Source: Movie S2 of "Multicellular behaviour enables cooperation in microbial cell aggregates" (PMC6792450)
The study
The authors combine a computational model with experiments on two marine Vibrio splendidus strains that feed on the polymer alginate by secreting alginate lyase. They ask how aggregate structure and cell behaviour relate to access to resources. The strain filmed here, 13B01, was chosen as the stronger enzyme secretor; 12B01 is the weaker one.

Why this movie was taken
It is a live view of one 13B01 aggregate. Cells were grown in shaken flasks at 25°C in minimal medium with about 0.075% low-viscosity alginate, then subsampled into 96-well plates. Cells are stained with the DNA dye SYTO9, presumably the signal shown in cyan. It is a single panel of 241 frames, apparently one optical plane from a confocal microscope (not stated for this movie). Playback is twice real time; the frame interval, culture age and scale are not given, and no clock or scale bar is visible in the supplied frames.

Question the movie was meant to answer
How are cells arranged within a 13B01 aggregate, and does that arrangement change over time?

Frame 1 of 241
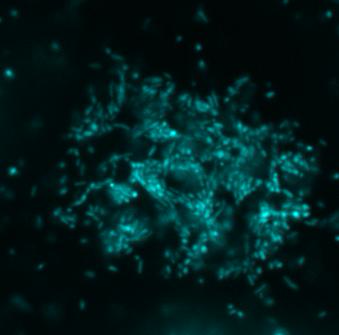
Vibrio splendidus 13B01 cells have gathered into a loose, porous aggregate in which they can share the products of alginate digestion. Alginate chains are too large to import intact, so secreted lyases cut them into oligomers that cells can take up. Those fragments diffuse, so a lone cell loses much of what it releases, while close neighbours can capture one another's products. Crowding also has a cost, because cells deep in a large cluster may compete for fragments or be cut off from fresh polymer and oxygen.

SYTO9 marks DNA, so the frame maps cells but not enzyme, alginate or any matrix holding them together. Short rods pack into bundles and curved sheets, many lying side by side, and these join around dark pockets to form an irregular network with a ragged edge. The pockets hold few stained cells in this plane; they could be fluid channels, or filled with unstained polymer or matrix. Scattered single cells surround the cluster, and may be leaving, arriving or simply living free.

One frame cannot separate fixed cells from motile ones. The movie will test whether the packed walls hold their arrangement while cells move through the pockets or exchange with the surroundings, which would alter who reaches polymer and oligomers.

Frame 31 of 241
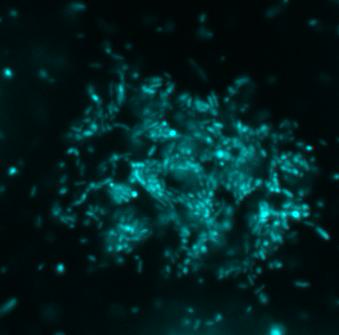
The packed 13B01 cells hold one another in place while the cells around them stay mobile, so the aggregate behaves as a cohesive scaffold in a suspension of loose cells. Its bundles, curved sheets and dark pockets keep their shape, and neighbours keep their relative positions. Something must therefore bind them, probably matrix polymer or direct cell-to-cell adhesion, neither of which SYTO9 shows.

Just outside the edge, a rod appears repeatedly near the same spot, lengthwise, then nearly end-on, then lengthwise at a new angle. If it is one cell, it is turning in three dimensions with little net travel, which fits Brownian rotation or loose tethering better than sustained swimming. Very fast swimmers could still be missed.

Bound cells also take on more stain. A dim rod already beside a peripheral bundle turns slightly near frame 16 and becomes about four times brighter, then stays so, and the whole aggregate brightens slowly. Because these cells barely move, SYTO9 is probably still loading, so brightness alone does not show a cell arriving. Clear traffic through the pockets is not visible, but whether they are open fluid remains unsettled.

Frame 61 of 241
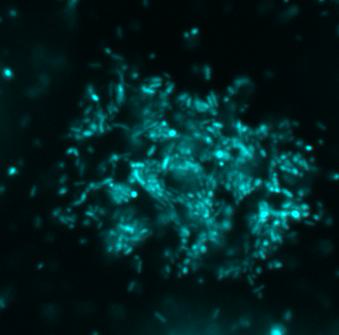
The aggregate keeps its packed framework while some of its fixed cells suddenly take up more SYTO9. A rod on the rim of the central pocket brightens within a few frames around frame 36 and stays bright. Others do the same in peripheral bundles and beside a smaller pocket. Where the earlier signal can be made out, a dimmer cell already lay at the same place and angle, so these are probably residents whose envelopes became leakier to the dye rather than cells that arrived. In Gram-negative bacteria such as Pseudomonas aeruginosa and E. coli, dead cells stain far more strongly with SYTO9 than live ones [PMC4337318]. Some of these cells may thus be damaged or dying, but the movie has no viability marker. For the pocket-rim rod, whose earlier outline is partial, tilting into the plane remains possible.

Outside, one loose rod turns through several orientations, shortens, blurs and disappears, so it has probably drifted out of the plane. That favours free tumbling over firm tethering for this cell. A long rod beside the margin also vanishes early, and smaller cells later occupy that area, suggesting turnover at the edge. Whether any joined permanently is unclear.

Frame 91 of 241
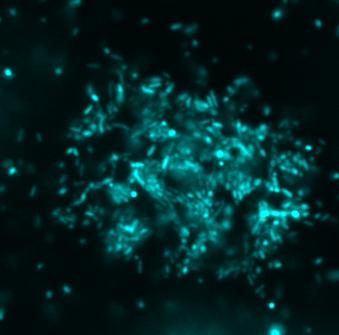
The 13B01 aggregate keeps its bound scaffold while loose cells test its margin. Near one end, a bright rod appears beside a trailing group of cells, touches or nearly touches it around frames 80 to 84, then is seen progressively farther out. Proximity alone did not secure it, so lasting attachment probably needs a suitable contact or enough matrix.

Small cells at the outer tip of a peripheral cluster keep changing place and angle, whereas bundles behind them stay aligned.

Several attached cells brighten abruptly without moving. On one flank, a faint rod beside a packed bundle more than doubles in signal from about frame 63, keeping its place and angle, so it was already held there rather than captured. A cell in the bridge of the peripheral cluster does the same near frame 86. Sudden entry of SYTO9 through a leakier envelope would explain rises that hold place, shape and level, although a small tilt is hard to exclude in crowded spots. More loose cells are in focus at the end, but drift through the optical section or stronger staining could explain that without dispersal or growth. The pockets still show no clear traffic.

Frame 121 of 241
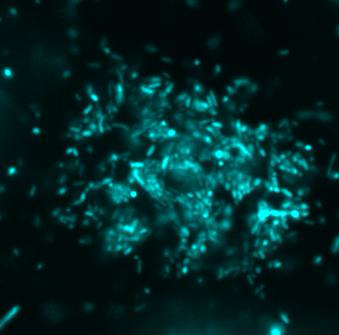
The 13B01 scaffold again holds its arrangement, so turnover over this interval is confined to the outside and the outermost cells. Bundles, curved sheets and pocket outlines stay in register, and no cell can be followed through a pocket. Only a few cells inside brighten in place, fewer than in the preceding intervals.

Beyond one flank, what looks like a single rod comes into focus, moves slightly toward the aggregate, then turns through several angles and drifts outward without docking. Two small rods off the tip of the brightest peripheral cluster disappear early, having drifted away or left the plane. A much longer rod arrives late in the surrounding fluid, perhaps a cell close to division or two joined end to end.

The loose cells that can be followed step in random directions with no shared drift, and their spread grows roughly in proportion to time. That is diffusion, so neither bulk flow nor steady swimming toward oligomers is carrying them, though the fastest swimmers would escape this tracking. A few isolated cells keep their exact positions, probably stuck to the well floor or to unstained material.

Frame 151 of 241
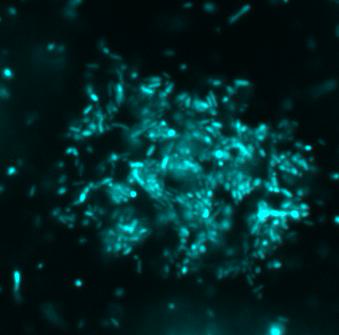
The scaffold holds its bundles and pocket outlines while two of its fixed cells abruptly gain stain. On a curved peripheral chain, a cell near the outer end and its immediate neighbour brighten around frame 126, and a spot in the packed bundle below the central pocket brightens around frame 140. Both places already held signal, and the brighter cells stay where they are. Probably SYTO9 entered cells whose envelopes had become leakier, rather than new cells lodging; in the crowded bundle, a neighbour tilting into the plane could look similar. No route through a pocket can be seen.

At one marginal loop, a rod repeatedly changes angle and brightness without leaving, suggesting a cell held loosely, perhaps at one end, by adhesion or matrix. Its signal goes up and down as it pivots, unlike the lasting rises inside.

The long rod noted earlier appears to stay near the aggregate while turning. A bend separates it into two segments, favouring two cells joined end to end, possibly daughters that have not separated, over one rigid long cell. Its lower part later blurs, probably by tilting out of the plane; separation is not visible.

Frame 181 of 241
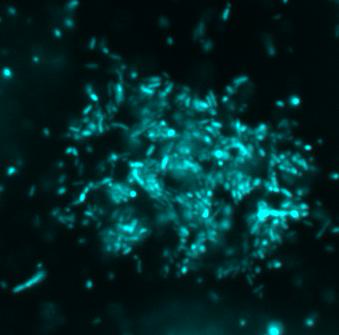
The packed 13B01 cells stay locked in place, while nearby cells visit the margin without clearly joining. Bundles, sheets and pocket outlines hold, and no cell can be tracked through a pocket. The cells that brightened last interval, on the peripheral chain and below the central pocket, stay equally bright, and no attached cell makes a further abrupt rise. A one-way gain that holds its level fits stain taken up and bound to DNA better than a wobbling cell.

Two small cells come into focus midway beside the upper margin, then are lost from view, so proximity again did not ensure capture. Late on, another rod appears near the tip of the trailing chain; attachment is too early to judge. The marginal-loop rod still pivots in place, while a cell beside it disappears.

The long rod swings through many angles with little net travel. It lies nearly straight, kinks sharply near its outer end, then straightens, strengthening the case for end-to-end cells with a flexible joint, probably unseparated sisters. Its earlier blurred part returns to focus, so that blur was tilt rather than separation.

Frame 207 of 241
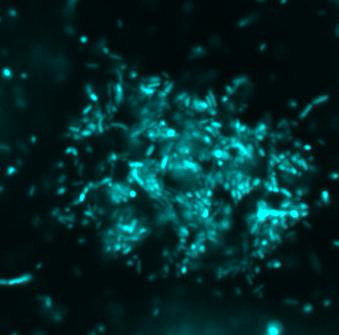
The bound 13B01 scaffold still does not rearrange, while cells outside it drift past without joining. Bundles, sheets and pocket outlines stay in register, and the cells that brightened earlier on the peripheral chain and below the central pocket remain in place. The rod near the trailing chain's tip does not lodge there: small cells are seen nearby at changing positions, and only a spot a little farther out remains at the end.

The long rod's outer segment bends one way, then the other, before the pair drifts partly out of view. Bending both ways strengthens the case for two cells with a flexible joint. A second such pair comes into focus beside the opposite flank, two segments with a dim gap, and turns without docking. The gap probably separates the DNA of two unseparated sisters, suggesting recent growth, though no division is seen and end-to-end adhesion could look similar.

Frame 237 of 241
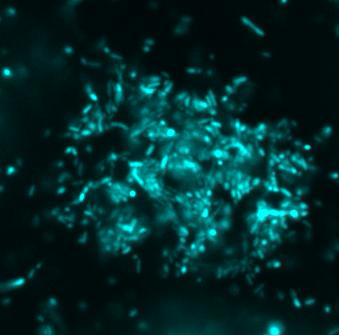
The aggregate keeps its packed framework, so the cells' arrangement is essentially fixed on this timescale while free cells turn over around it. Bundles, sheets and pocket outlines hold, and no cell can be followed through a pocket.

Beside one flank, a compact, very bright cell turns into a dimmer rod, then moves outward and is lost. A rod seen end-on probably concentrates its stained DNA into one spot.

Inside, a spot in the lower lobe swells in brightness over a few frames from about frame 216 and persists without moving. Sudden SYTO9 entry or an attached cell pivoting end-on would both give a compact spot. In another peripheral lobe, a cell fades near frame 224 while small neighbours at the lobe's edge become clearer, a local shift in which attached cells probably tilt or slip slightly. Such movement dims some cells as it brightens others, whereas most earlier changes were one-way rises.

The segmented pair leaves focus, then what is probably the same pair returns and keeps turning close to the margin without visibly docking. Fixed neighbours could exchange oligomers repeatedly, whereas passing cells would get only brief access, though this stain cannot test either.

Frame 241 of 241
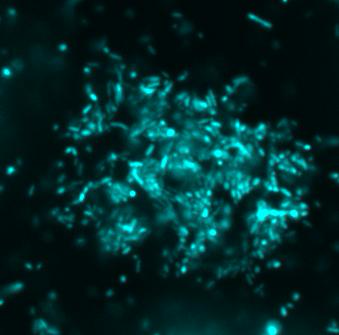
The 13B01 aggregate ends with its framework unchanged, and the small movements left suggest a graded hold on cells: locked in bundles, loosely held at the fringe, free outside. Just beyond the lower lobe, a cell comes into focus beside a stationary spot and changes angle while staying close, so it may be pivoting on a loose attachment or simply passing. Farther out, a small spot stays fixed while a neighbouring cell moves around it at about a cell length. The two may be linked by unstained matrix, but free cells here drift randomly by only a fraction of a cell length per frame, so staying close this briefly is not proof.

At the upper margin, a rod moves step by step toward the bundles, turning as it goes, and ends beside them. Earlier visitors left, so docking cannot be assumed.

Over this movie, then, the arrangement persists while exchange is confined mostly to the edge. Stable neighbours could share oligomers. The pockets stay open and free of visible cell traffic, but whether fluid moves through them is untested, and slower remodelling by growth or division would be missed.

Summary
*V. splendidus* 13B01 feeds by releasing lyases that cut alginate into small oligomers. Because these diffuse, stable neighbours could capture one another's products. The cells here are packed into bundles and curved sheets around dark pockets. Times are frame numbers because the frame interval is not given.

From frame 1 to 241 this framework persists: pocket outlines and most neighbours keep their places, so matrix or direct adhesion, both unstained, probably binds the cells. The stain does change. The aggregate brightens by more than a third, mostly in the first half, and about 30 cells or spots brighten abruptly, mostly in place and without fading again (for example frames 36, 66, 86, 126, 140). These are probably resident cells whose envelopes became leakier to SYTO9, not cells moving in. A rare local shift occurs in a peripheral lobe near frame 224.

Movement is concentrated at the margin. Some rods pivot as if loosely held, while free cells diffuse past, mostly without docking (frames 91–207). Segmented long rods turn nearby from frame 121, and one rod reaches the upper margin by frame 241. Whether it attaches is unknown.

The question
The movie answers partly. The arrangement is clear in this plane: cells form a porous, irregular network of packed bundles and curved sheets, with pockets holding few stained cells. After correction for slow stage drift, this network does not rearrange over the recording. In the same paper's 12B01 aggregate (Movie S3) the interior pattern changes strongly within ten frames while stuck debris stays fixed, so internal mixing is detectable when present; frame intervals may differ. Loose 13B01 cells followed outside spread like diffusing particles, with no shared drift.

The authors' caption calls this a channelling strategy. The pockets do stay open and free of visible cell traffic, but fluid or polymer transport through them was not measured. The fastest swimmers could be missed, one plane cannot give the three-dimensional structure, and slower growth would be missed.

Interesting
1. Attached cells brighten abruptly, mostly one at a time, and stay bright (frames 9–217). Dead Gram-negative cells take up much more SYTO9 than live ones [PMC4337318], so some may be losing envelope integrity, perhaps from the dye or the laser. Confidence: high that the rises are lasting, moderate for dye entry, low for death. Test: add propidium iodide, vary the light dose, and repeat with cells expressing a fluorescent protein.

2. Some free long rods are segmented and flex at a joint (frames 151–207; a second pair at 207). They may be unseparated sisters, so incomplete separation could help seed clusters. Confidence: moderate for two jointed cells, low for seeding. Test: add a membrane stain and follow single cells through division.

3. Free cells approach the edge yet often leave (frames 91, 181), while some attached rods only pivot (frame 151). Capture may need a suitable contact or matrix, with polar attachment as a first step. Confidence: moderate that contact often fails, low for mechanism. Test: track differently labelled added cells, stain matrix, and compare adhesion mutants.

4. Cells line up side by side in curved sheets and narrow chains around pockets that keep their shape (frames 1–241). They may coat unstained gel or border fluid held open by adhesion. Confidence: high for the pattern in this plane, low for cause. Test: image stacks with labelled alginate, matrix stain and diffusing tracer beads.

